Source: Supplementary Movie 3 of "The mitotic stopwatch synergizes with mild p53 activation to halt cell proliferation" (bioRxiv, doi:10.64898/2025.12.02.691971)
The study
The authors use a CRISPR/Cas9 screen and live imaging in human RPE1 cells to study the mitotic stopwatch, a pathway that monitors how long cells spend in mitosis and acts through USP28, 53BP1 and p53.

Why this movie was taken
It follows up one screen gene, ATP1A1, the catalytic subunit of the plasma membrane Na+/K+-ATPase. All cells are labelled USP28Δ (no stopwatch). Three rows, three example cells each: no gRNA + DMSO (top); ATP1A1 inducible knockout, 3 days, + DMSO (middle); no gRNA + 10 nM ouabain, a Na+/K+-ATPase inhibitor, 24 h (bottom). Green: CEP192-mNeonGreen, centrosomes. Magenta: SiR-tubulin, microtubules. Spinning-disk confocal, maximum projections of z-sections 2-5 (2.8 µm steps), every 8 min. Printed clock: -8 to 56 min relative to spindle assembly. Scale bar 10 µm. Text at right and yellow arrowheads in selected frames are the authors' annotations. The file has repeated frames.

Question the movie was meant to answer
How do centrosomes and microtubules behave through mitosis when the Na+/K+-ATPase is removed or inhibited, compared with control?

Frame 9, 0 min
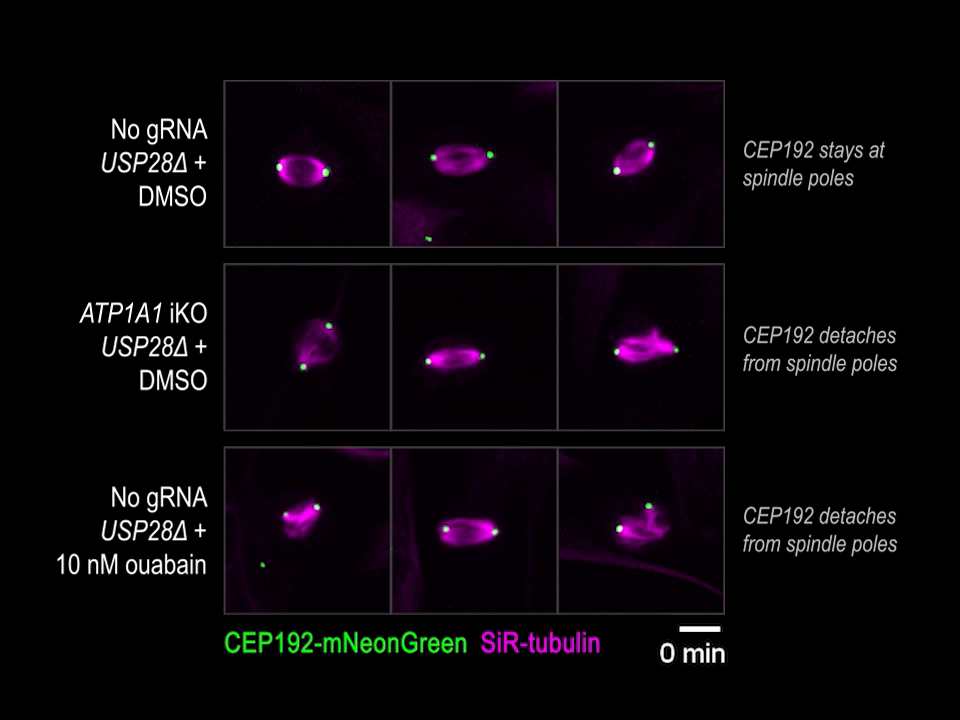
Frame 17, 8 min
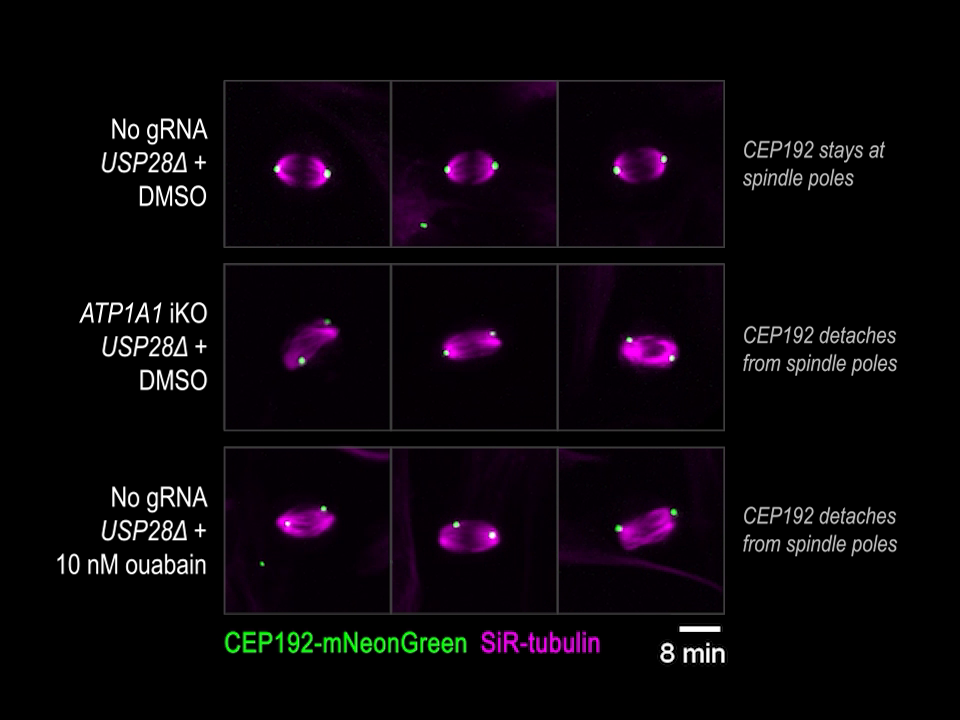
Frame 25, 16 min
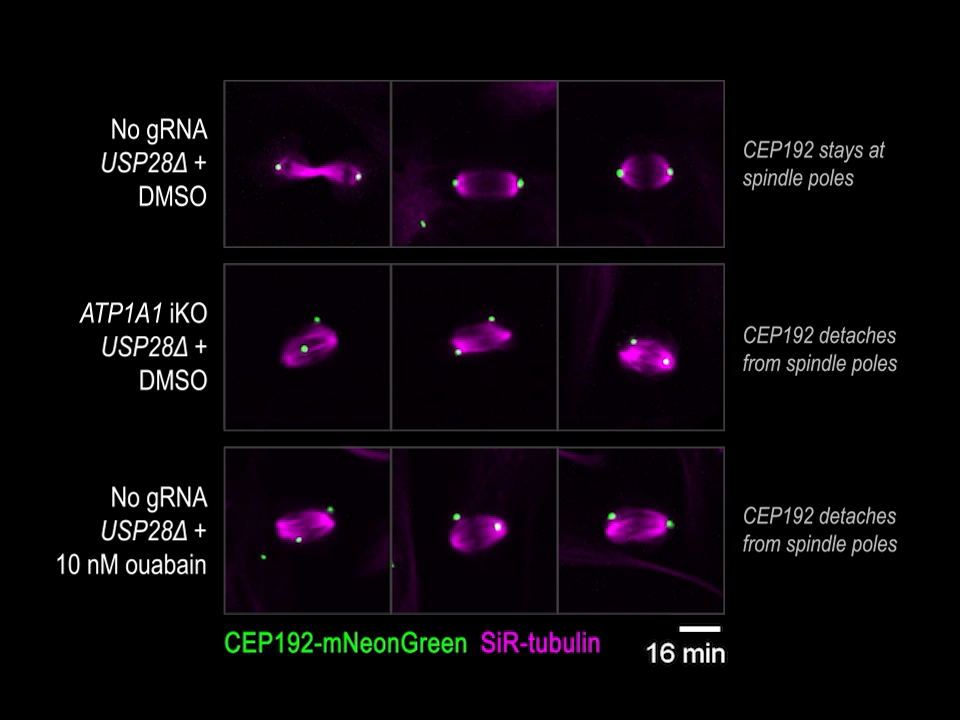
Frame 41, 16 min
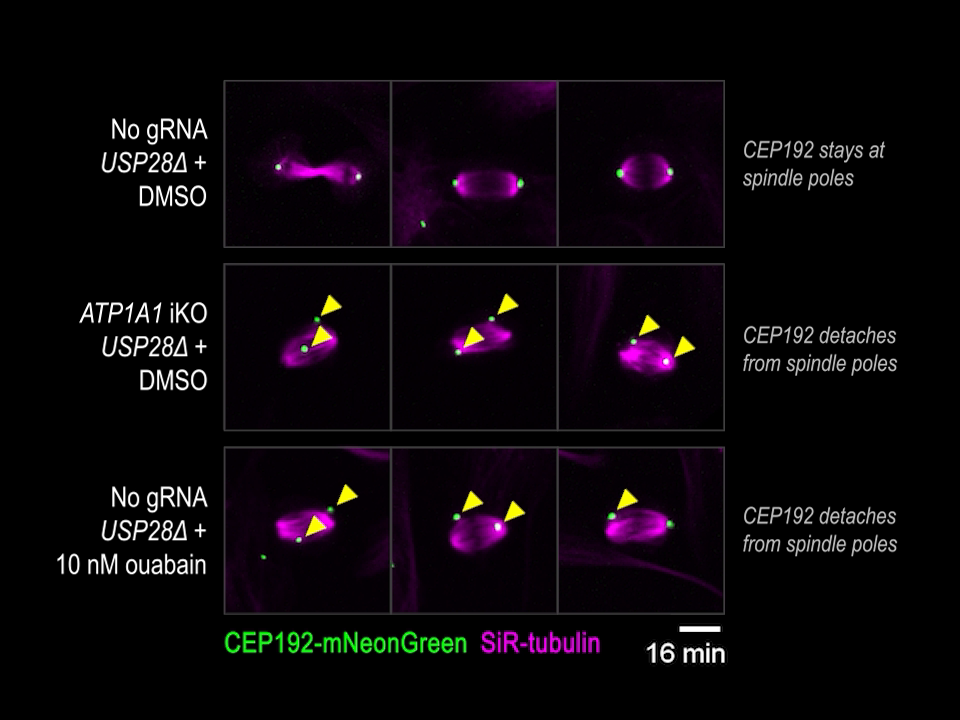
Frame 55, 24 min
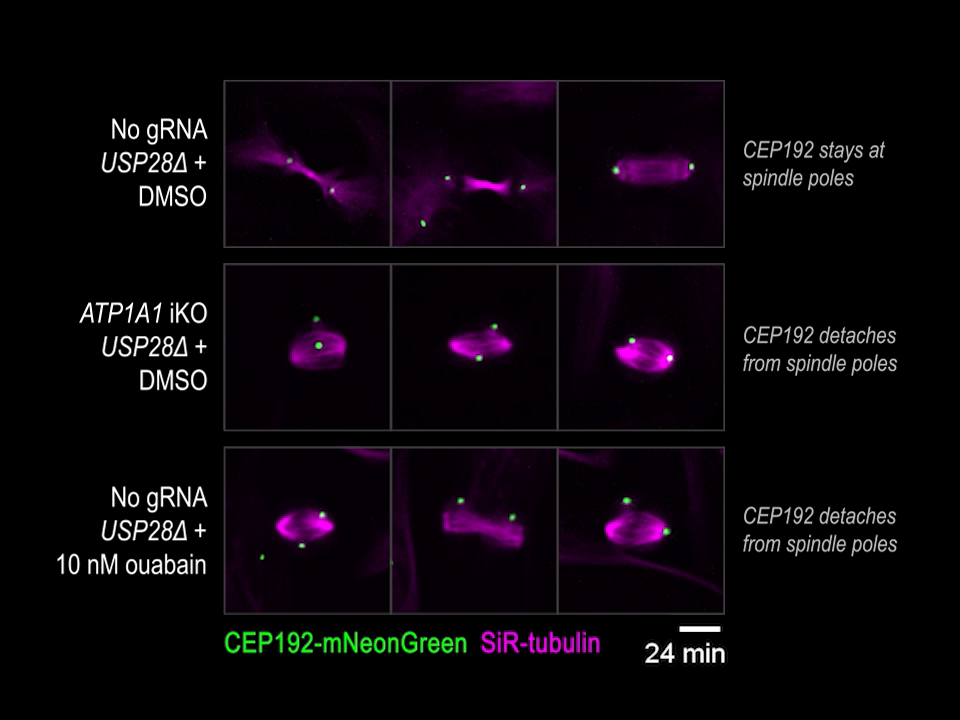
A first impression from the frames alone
The spindle axis and the centrosome-centrosome axis rotate apart, as if the spindle turns independently of the centrosome pair. Seen: in the middle knockout, the line joining the two CEP192 foci tilts steadily against a nearly fixed spindle, by rough estimate from the stills about 5°, 20°, 45° and 65° at 0, 8, 16 and 24 min. In the left knockout both axes start steep and aligned; the spindle then turns to nearly horizontal by 24 min while the foci stay near vertical or tilt slightly the other way. In the middle ouabain cell the foci line barely changes between 8 and 16 min while the spindle tilts away, and the two are roughly parallel again at 24 min. Established: cortical dynein normally orients the spindle by pulling on astral microtubules anchored at centrosomes. Inference: the defect may be a lost torque coupling, with centrosomes still following cortical cues while the acentrosomal spindle body turns freely. This differs from random drift of single centrosomes and would explain why foci reach the flanks in pairs.

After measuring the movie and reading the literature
Spindle and centrosome lines part through ordinary detachment
When the cell's sodium-potassium pump is lost or inhibited, the line joining the two centrosomes parts company with the spindle in some cells, but in the eight detaching cells tracked there was no sign that the two centrosomes usually turn as a pair, so this is most simply the centrosome detachment the authors already report.

In a normal mitosis each centrosome sits at a spindle pole, so the line joining the centrosomes is also the spindle's long axis. The first reader saw these lines separate when the Na+/K+-ATPase was lost and proposed that a free spindle turns independently of a centrosome pair steered by the cortex.

What cannot be tested comes first. The files hold 2D projections every 6-8 minutes, without a cortex marker, so torque, cortical cues and 3D rotation are untested.

What is seen: the separation is real in 2 of the 3 named cells. In the middle knockout the mismatch grows 0, 11, 34, 60 degrees over 24 minutes while the spindle stays within about 7 degrees. In the left knockout the spindle turns from 57 to 13 degrees while the foci line goes from 59 to 94. In the middle ouabain cell the spindle turns only about 9 degrees, and the 'return to parallel' is two foci on one flank of an anaphase spindle. Mismatch stays at 8.4 degrees or less in 10 of 10 non-detached Movie 4 cells, including a control whose spindle swings about 83 degrees.

A rotating pair should carry both centrosomes the same way to opposite flanks. That outcome appears in 3 of 8 detaching cells. In 2 of 8 both foci reach the same flank, in 2 of 8 one leaves while the other stays near its pole to at least 32 minutes, and in 1 of 8 both gather at one side. Angular steps of the two foci correlate in attached cells (0.86, 15 steps) but no correlation was detected in detaching cells (0.13, 29 steps; same sign in 15).

Evidence against this reading: the middle knockout's foci move in the same sense in two of three steps; right knockout foci are briefly on opposite flanks at 40 minutes, when the outline is almost round; excluding large steps raises the correlation to 0.29 (p=0.17). Eight selected cells cannot exclude moderate coupling or coherence in a subset. Tilt in z probably contributes in the left knockout.

The paper already reports that one or both centrosomes detach, counts it (14/43 knockout, 7/60 ouabain, 0/110 control) and prints what appears to be the middle knockout cell in Fig. 3d; Extended Data Fig. 2 grades the defect. I found no axis measurement. Random movement of detached centrosomes is described for asp mutant fly neuroblasts, and detachment after HSET, CEP215 or NuMA loss is known. I infer, at about 75%, that the diverging lines restate separate detachment of each centrosome. What remains new is only a small tracking result with a null outcome.

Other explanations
(1) Coherent rotation of a centrosome pair against the spindle, or a spindle turning free of cortex-held centrosomes, in all or some cells: about 15%. For: 3 of 8 cells end on opposite flanks in the same sense; middle knockout has two same-sense steps; the upper focus of the left knockout drifts little while the spindle turns about 44 deg by 24 min. Against: 5 of 8 cells end otherwise (right knockout at 40 min being ambiguous), no step correlation detected, separation falls. No cortex marker, so torque and cortical cues are untested.
(2) Spindle tilt in z (maximum projection of 4 sections, 2.8 um) as sole cause: about 7%; a likely contributor in the left knockout, whose outline rounds to aspect 1.1-1.2 and whose lower focus projects onto mid-spindle. Against: middle knockout keeps aspect 1.9 or more and length 16-17 um as mismatch reaches 60 deg, and its foci lie off the spindle axis by 3.5 and 4.2 um. Not testable further without z data.
(3) Montage or segmentation artefact: about 3%. Mismatch is unaffected by panel rotation; controls read 8.4 deg or less; segmentation does explain part of the middle-ouabain claim.

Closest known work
NEAREST: the source preprint (opened): same cells, one or both centrosomes detach. Left as new here: only the angle tracks and the coordination test in 8 cells, with a null result.
PMC10047693 (opened, passages), ASPM/Asp review: detached centrosomes in live asp mutant Drosophila neuroblasts 'can move randomly within the dividing cell', sometimes both going to one daughter. Same kind of behaviour; different gene and organism.
PMC4802056 (opened, passages): HSET/CEP215 mutant DT40 cells, partial or complete detachment of one or two centrosomes, also live; no ion pump and no axis analysis in passages read.
PMC5706958 (opened, passages): NuMA knockout RPE1 cells have detached centrosomes; same cell line, but poles also lose focus.
PMC5560699 (opened, passages): 100 nM ouabain separates centrosome from nucleus in RPE cells; not spindle poles.
PMC6030115 (opened, passages): LIMK1 and centrosome integrity; no matching result in passages read.

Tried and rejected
Single-component segmentations failed on bright half-spindles (some controls read up to about 90 deg off) and were replaced by a hull method that reads Movie 3 controls at 6 deg or less. The 10-cell Movie 4 control figure (8.4 deg) comes from the a check method, which behaved there; three of those cells were rechecked with the hull. Left knockout at 32-40 min and late right cells have poorly defined axes; these frames were not used for the angle claim, but their steps are among the 29 in the correlation. Excluding steps over 60 deg raised the correlation to 0.29 (p=0.17), still not detected. Panel rotation excluded as a cause of mismatch. Ten searches, covering spindle/centrosome decoupling and ouabain in mitosis, found no report of coherent pair rotation; weak evidence of absence.

